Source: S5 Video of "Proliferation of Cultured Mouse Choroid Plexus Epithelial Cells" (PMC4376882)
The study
The authors culture primary CPECs from postnatal day 4-10 mice, treat them with Ara-C to remove dividing non-epithelial cells (about 90-95% CPECs), and test how scratch injury and the growth factors IGF-1 and EGF affect the cell cycle.

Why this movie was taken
It is the scratch plus IGF-1 and EGF condition; a separate movie is the comparison (S4 Video, captioned no growth factors, but EGF alone in the figure legend). A confluent monolayer from Fucci cell-cycle reporter mice was scratched with a 2 mm microspatula, washed and imaged live (confocal, 10X objective). Nuclei report cycle phase: red mKO2 = G0/G1; green mAG1 = S, G2 and M; both together (orange/yellow) = S. Grey is bright field. Single panel after an opening title card. The scratch borders are not marked in the frames seen. Stated interval is 15 or 20 min; the printed clock reads 21 h 30 min at the end. Printed scale bar 100 µm.

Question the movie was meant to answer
In a scratched CPEC culture given IGF-1 and EGF, do nuclear cell-cycle colours change over time, and if so, when, where and in how many cells?

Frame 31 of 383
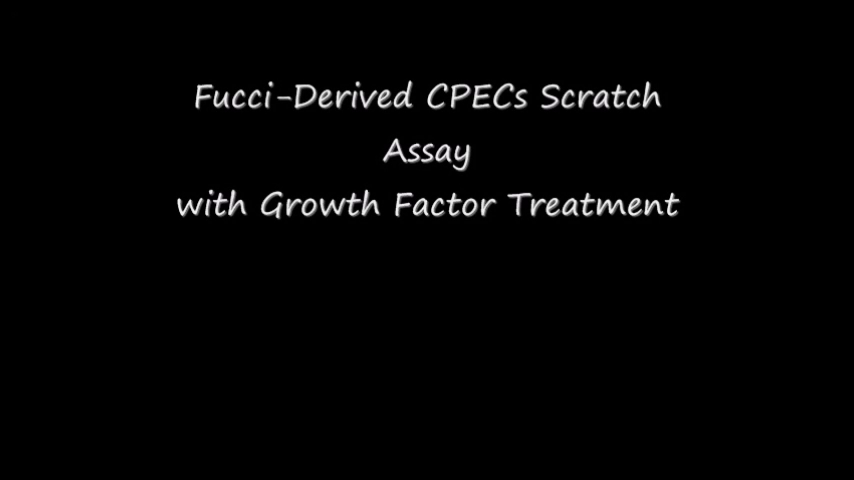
Choroid plexus epithelial cells form the polarised, tight-junction-sealed sheet that secretes cerebrospinal fluid and separates blood from CSF in the brain ventricles. In vivo this epithelium is known to turn over very slowly, so most of the cultured cells are probably resting in G0/G1, all the more because Ara-C has killed cells that were replicating DNA. Each nucleus carries the Fucci reporters, which in other work follow two opposing ubiquitin ligases: mKO2 is fused to a Cdt1 fragment that accumulates in G0/G1 and is degraded once S phase begins, while mAG1 is fused to a geminin fragment that builds up through S, G2 and M and is destroyed by APC/C at late mitosis. Overlap marks cells entering S.

Scratching removes neighbours, breaks junctions and relieves contact inhibition; IGF-1 and EGF should add PI3K–Akt and Ras–ERK signalling, which can raise cyclin D and push cells past the G1 restriction point. The experiment asks whether the two together bring quiescent cells back into cycle, and whether re-entry favours the wound edge.

The cells' starting state is still unknown: this frame is only the title card naming the scratch and growth factor treatment, so the baseline mix of mKO2 and mAG1 nuclei must come from the first image of the culture.

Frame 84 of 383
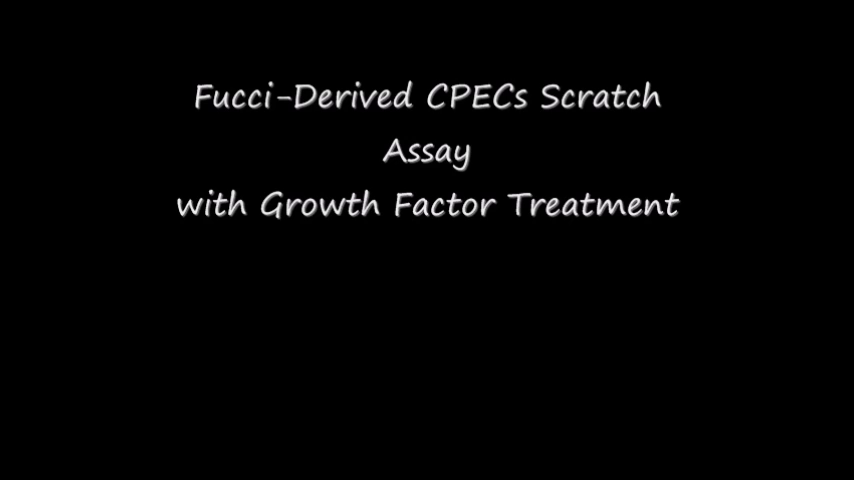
The epithelial cells have still not been shown, because the title card persists unchanged. This stretch says nothing about their cell-cycle state or their response to the wound, and no culture time should be counted against it.

When the culture appears, timing will matter as much as reporter identity. In other mammalian cells, leaving quiescence usually takes many hours, since growth factor signalling must first build up cyclin D, inactivate Rb and release E2F before DNA replication starts. If these cells are truly resting in G0, mAG1 should therefore appear only late in a recording of about 21 hours. Nuclei already carrying mAG1 in the first images would more probably be cells that were cycling before imaging began, or some of the 5–10% non-epithelial cells that survived Ara-C, than cells answering IGF-1 and EGF.

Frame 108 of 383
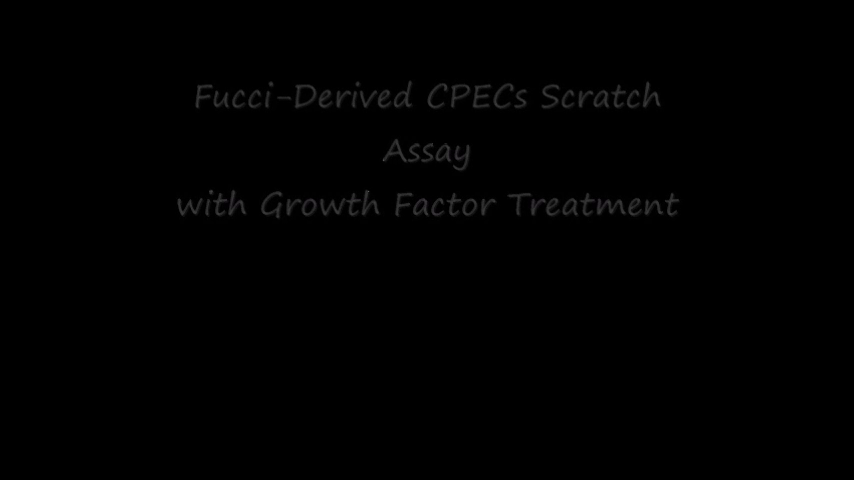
The epithelial cells are still out of view: the title is only fading out, so this interval adds nothing on their cell-cycle state or on the wound, and the baseline remains to be read. If the culture fades in the same way, mKO2 and mAG1 will brighten together in every nucleus, and that rise should not be taken for reporter accumulation.

Two responses will need separating once the cells appear. In other epithelia, sheets close scratches first by spreading and crawling, within hours and without division, and the same ERK and PI3K signals that favour cycle entry also drive that motility. Movement into the gap would therefore not show that IGF-1 and EGF restarted the cycle. The stronger evidence would be a single tracked nucleus that loses mKO2 while gaining mAG1, and then divides.

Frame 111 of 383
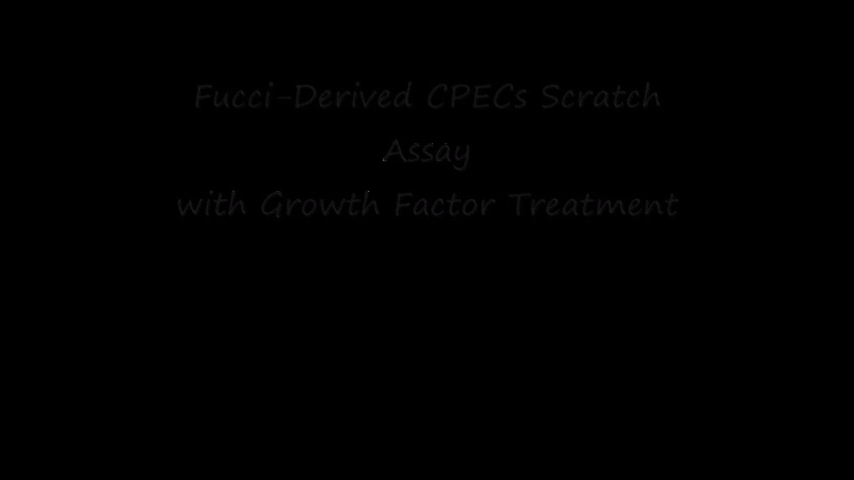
The epithelial cells have still not come into view: only the last of the title remains and no nuclei lie behind it, so neither their cell-cycle state nor their response to the wound can be read. The darkness here comes from the title fading and says nothing about the reporters.

Dark nuclei will mean something once the culture appears. In other Fucci cells, both reporters are low for a while just after mitosis, because APC/C has destroyed the geminin fragment before the Cdt1 fragment has built up again. A cell that loses mAG1 and briefly goes dark may therefore have divided, although death or drifting out of focus could look the same; two daughters that later regain mKO2 would settle it. Long-resting cells should instead carry strong mKO2, since it has had time to accumulate.

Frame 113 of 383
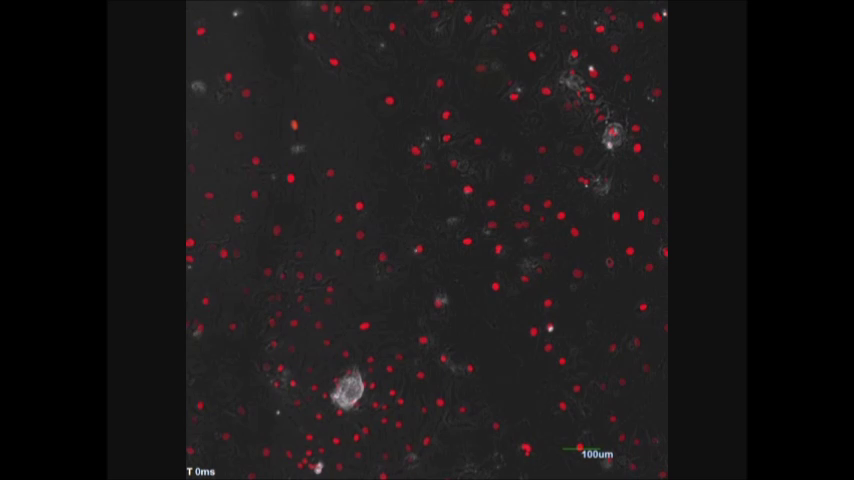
At time zero, nearly all of the epithelial cells are in G0/G1: of well over a hundred visible nuclei, almost every one carries mKO2 and none is clearly mAG1 alone. This fits a resting epithelium purged of replicating cells by Ara-C, though mKO2 cannot tell quiescent G0 from G1. One nucleus in the sparser upper left part of the sheet, and perhaps a fainter one in the upper middle, carries both reporters. These cells were probably already entering S phase, since the growth factors have had little time to act.

mKO2 varies severalfold between nuclei, and many dim ones lie in the crowded patch beside the bright cell clump. They may be recent G1 cells, lower expressers or slightly out of focus, so dimness alone does not mean leaving G1. Nuclear spacing is uneven, but no clear cell-free wound lane shows, so distance from the injury cannot yet be judged.

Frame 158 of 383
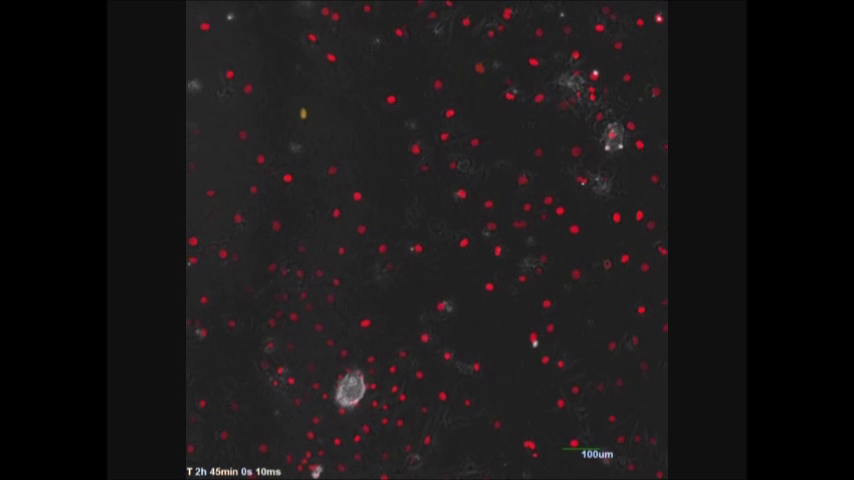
One epithelial-sheet cell is now moving through S phase while almost all the others stay in G0/G1. The double-positive nucleus in the sparse upper left shifts steadily, over 2 h 45 min, from mostly mKO2 to a more even mix with mAG1. This is what is expected as SCF-Skp2 removes the Cdt1 fragment and the geminin fragment, no longer targeted by APC/C, builds up. The nucleus also travels a few tens of micrometres, so this cell migrates while replicating. The fainter upper-middle candidate carries only a trace of mAG1, and its mKO2 strengthens instead of falling. That is the opposite of S-phase entry, so it is at most a doubtful second case.

The first cell had probably passed the restriction point near or before the start, so it is weak evidence that IGF-1 and EGF woke resting cells. No nucleus is clearly mAG1 alone, and I see no division. Many other nuclei move slightly, in differing directions and still with mKO2, suggesting modest motility without cycle entry and no obvious directed closure of a wound.

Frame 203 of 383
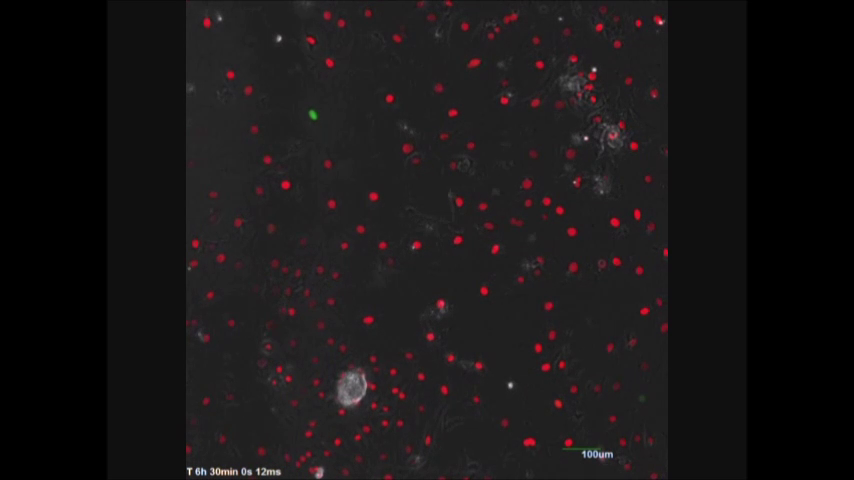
The sparse upper-left cell has now completed the reporter switch: its mKO2 falls to about a quarter of its starting level by 4 h 30 min and is gone by about 6 h, while mAG1 stays bright to 6 h 30 min. This fits continuing SCF-Skp2 destruction of the Cdt1 fragment while APC/C-Cdh1 stays off, and places the cell in S or G2, which Fucci cannot separate. It has not divided, and it drifts only about 25 µm.

The upper-middle candidate did not follow. It still looked slightly mixed at 4 h, but the nucleus there now reads as mKO2, so it shows no S-phase entry. The trace of mAG1 may have been reporter overlap or a change in focus.

A faint mAG1 nucleus appears near the lower right edge from about 4 h, with no mKO2 nucleus seen there beforehand, so it may be a cell with little mKO2 or one coming into focus. A brighter nucleus to its left begins to look slightly mixed after 6 h, still tentatively. The rest remain in G0/G1 and shuffle only modestly, so 6.5 h of growth factor has not produced widespread re-entry.

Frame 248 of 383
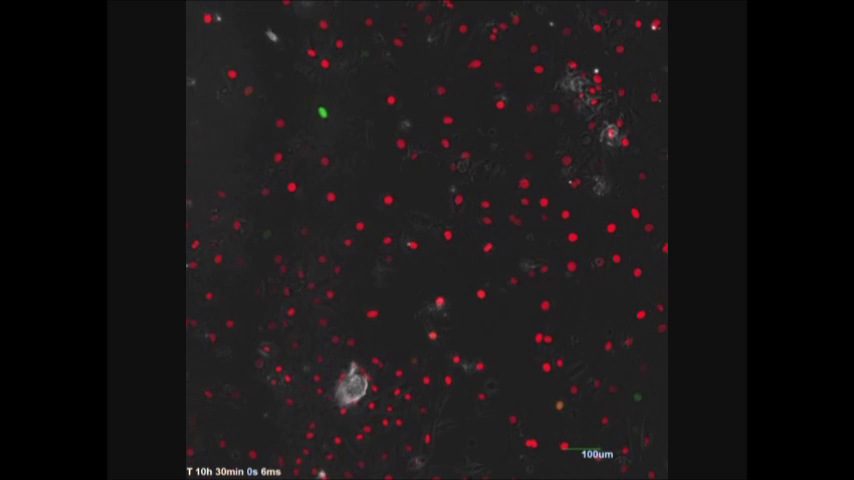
More epithelial cells are now starting DNA replication, one by one. The tentatively mixed nucleus at lower right is confirmed: its mAG1 keeps rising, and from about 8 h its mKO2 falls, by roughly a third at 10 h 30 min, though mKO2 is still the stronger signal. This is the reporter handover expected at S-phase entry. A dim nucleus in the left part of the sheet exchanges its mKO2 for faint mAG1 between about 7 h 45 min and 10 h 15 min. A nucleus up and right of the bright clump, and a dim one at upper left, begin to look mixed only near the end, so they are probable later entrants. These cells began as mKO2-bearing G0/G1 cells, which makes them better candidates for a response to injury and growth factors. Some may already have been partway through G1, however, and spontaneous entry cannot be excluded.

The first mAG1 cell stays bright and undivided after about 6 h in S/G2, still migrating slowly. The faint lower-right mAG1 nucleus persists. Two close mKO2 nuclei at right drifted together; they are not new daughters. Most cells remain in G0/G1, so recruitment is scattered and asynchronous.

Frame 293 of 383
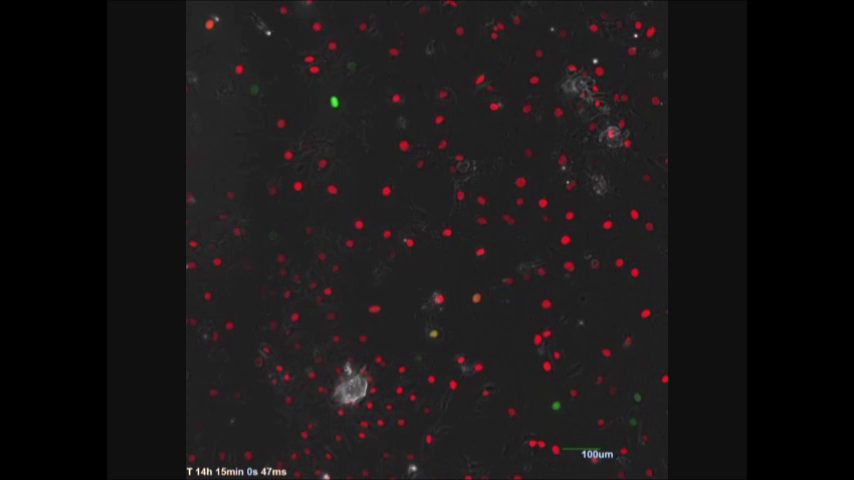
Several epithelial cells are now in S phase or beyond, and later entrants keep joining them. The lower-right cell reaches an even mix near 12 h and is essentially mAG1 alone by about 14 h, so its reporter handover, counted from the first rise of mAG1 near 6 h, took roughly 8 h, as SCF-Skp2 cleared the Cdt1 fragment. Both probable late entrants are confirmed: the cell up and right of the bright clump reaches an even mix, and the dim upper-left cell becomes faintly mAG1. A neighbour above and right of the clump gains mAG1 and begins to lose mKO2 after about 13 h; a corner nucleus at upper left may be following.

Such delayed entry from mKO2-positive G0/G1 fits a slow growth-factor-driven passage through G1, but without the comparison it cannot be attributed to IGF-1 and EGF.

A second faint mAG1 nucleus appears near the persistent lower-right one from about 11 h, and another near the first cell at upper left, neither with a visible mKO2 nucleus beforehand. They are unlikely to be new daughters, since mitosis should destroy mAG1. The first cell remains undivided in S/G2 after nearly 10 h. Most cells stay in G0/G1, and entrants form no clear wound-edge band.

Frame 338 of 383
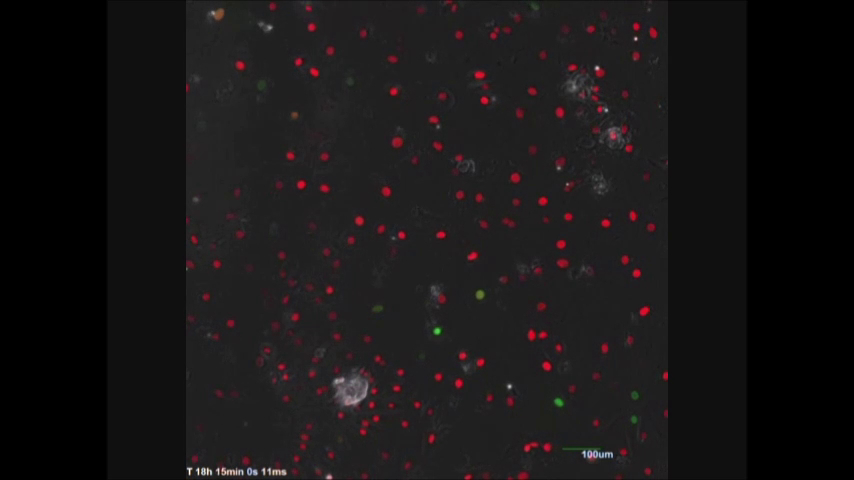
The first mAG1 cell, in the sparse upper left, has probably entered mitosis, the first in this movie. Its nucleus stays bright and compact until 16 h. By 16 h 30 min the cell has a refractile, rounded outline with weaker mAG1 spread through it, as expected when the nuclear envelope breaks down. The rounded state lasts about 45 min; mAG1 falls almost to nothing between 17 h and 17 h 15 min, consistent with geminin-fragment destruction by APC/C in late mitosis, and by 17 h 30 min the refractile outline has collapsed as if the cell were flattening again. No daughters are resolved by 18 h 15 min. They may be in the early-G1 gap with little of either reporter, but death or detachment is not excluded.

Other cells keep crossing into S phase. The cell up and right of the clump becomes essentially mAG1 alone by about 17 h, its neighbour is now mixed and slightly mAG1-weighted, and a third nearby goes from mKO2 to dim mAG1 within 4 h. One upper-left nucleus becomes mixed, and a nucleus in the crowded patch below the clump has lost most of its mKO2. Entry remains a minority, asynchronous response; most cells stay in G0/G1.

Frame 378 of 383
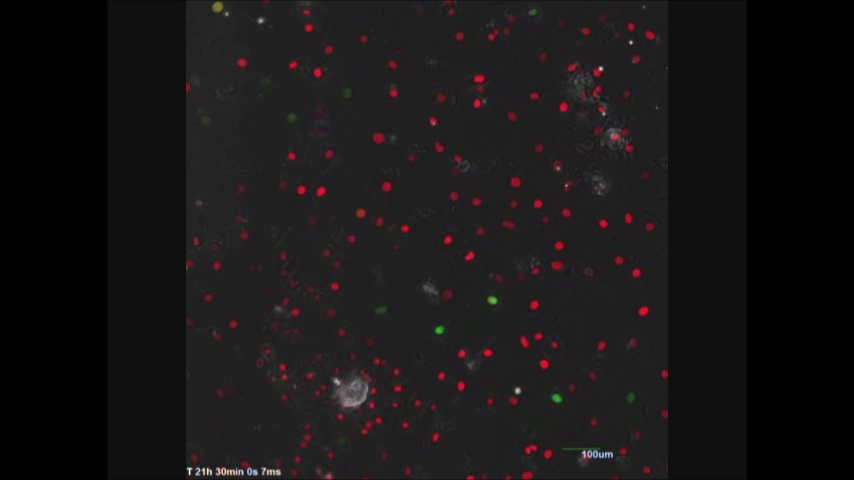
The growth-factor-treated cells keep entering S phase one at a time to the end. Beside the clump, the neighbour that began its reporter switch earlier is strongly mAG1 but keeps about a quarter of its starting mKO2 at 21 h 30 min, more than 11 h after its mAG1 first rose, a slower handover than the roughly 8 h at lower right. The corner nucleus at upper left becomes evenly mixed, confirming its entry, and the mixed cell below it is now dim mAG1 alone, as is one in the crowded patch below the clump. A central mKO2 nucleus gains only a trace of mAG1, so it is a probable late entrant.

The lower of the two lower-right mAG1 nuclei compacts, shrinks at 20 h 30 min and loses all mAG1 by 20 h 45 min. So abrupt a loss suggests mitotic exit, though death or focus loss could explain it; no daughters show. Where the first cell rounded up, a faint mKO2 patch builds from about 19 h 30 min. It could be one daughter entering G1, but a similar patch just below predates the rounding, so a division is not proved.

Only about a dozen cells carry mAG1, with no wound-edge band. That minority is no larger than the expected 5–10% of non-epithelial cells, so their identity is uncertain, and attributing entry to IGF-1 and EGF still needs the comparison movie.

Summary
Choroid plexus epithelial cells form the CSF-secreting blood–CSF barrier and are known to renew slowly (PMC2964622). Fucci reports when they leave rest: the mKO2-tagged Cdt1 fragment is destroyed by SCF-Skp2 as S phase begins, while the mAG1-tagged geminin fragment accumulates until APC/C destroys it in late mitosis (PMC10958192). At time zero almost every nucleus carried mKO2, so the sheet was in G0/G1. One sparse upper-left cell was already entering S phase; its mKO2 was mostly gone by 4 h 30 min and absent by 6 h, it stayed in S/G2 for roughly 10 to 12 h, and it rounded up by 16 h 30 min and lost mAG1 by about 17 h 15 min, a probable mitosis with no daughters resolved. From about 6 h other cells switched singly: one at lower right between 6 h and 14 h, one near the clump by 17 h, its neighbour still keeping a quarter of its mKO2 at 21 h 30 min. A faint mAG1 cell at lower right lost its signal abruptly between 20 h 30 min and 20 h 45 min, a possible second mitotic exit. At the end about a dozen nuclei carried mAG1 while most kept mKO2. Cells shuffled modestly, with only a weak net convergence of about 20 µm toward the middle of the field and no visible gap to close.

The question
Yes, some nuclei change phase, but few and asynchronously. mAG1-bearing nuclei rose from one at 2 h 45 min (frame 158) to roughly ten at 14 h 15 min (frame 293) and about a dozen at 21 h 30 min (frame 378), among about 150 or more mKO2 nuclei. New entries began mainly after 6 h and continued to the end. They were scattered, with no wound-edge band, but no scratch lane is visible here, so position relative to injury is unresolved. In the comparison movie (S4), counted the same way over the same 21 h 30 min, mAG1 nuclei rose from none to three among about 160; that field does show a cell-free lane, and cells beside it moved about 40 µm toward it. The difference favours more entry with IGF-1 and EGF, but it is one field each, with different local density and wound position, and whether S4 received EGF is unclear. The movie clearly shows cell-cycle entry, and only partly answers where and how many. It cannot by itself attribute entry to IGF-1, EGF or scratching, nor prove that divisions finished.

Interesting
1. Cells that entered S phase seldom visibly finished dividing. The lower-right cell remained mAG1-positive and undivided about 7.5 h after losing mKO2, and only two cells lost mAG1 abruptly as expected at mitotic exit. The others may simply have a long S/G2, or a G2 checkpoint arrest, perhaps from residual Ara-C damage. Confidence in the delay is moderate, in the cause low. Longer imaging, EdU, phospho-histone H3 and γH2AX would separate these.

2. mAG1 nuclei lay in looser regions: at the end their local density was about 0.7 neighbours per 100 µm square, against 1.1 around mKO2 nuclei, although one entrant sat in the crowded patch below the clump. Crowding may restrain entry, for example through Hippo–YAP, or these may be different cells. Confidence is moderate in the association, with so few entrants, and low in the cause. Relating local density to entry in more fields, with YAP staining, would test it.

3. Some mAG1 nuclei were persistently dim, especially at upper left, while others became bright. Several dim ones had clearly carried mKO2 before, and one at left almost faded away; others appeared with no mKO2 seen first. Dim cells could be weaker expressers, flatter or out of focus, dying, or surviving non-epithelial cells. The difference is fairly certain, its meaning is not. Staining the same cells afterwards for transthyretin, a fibroblast marker and DNA content would help.

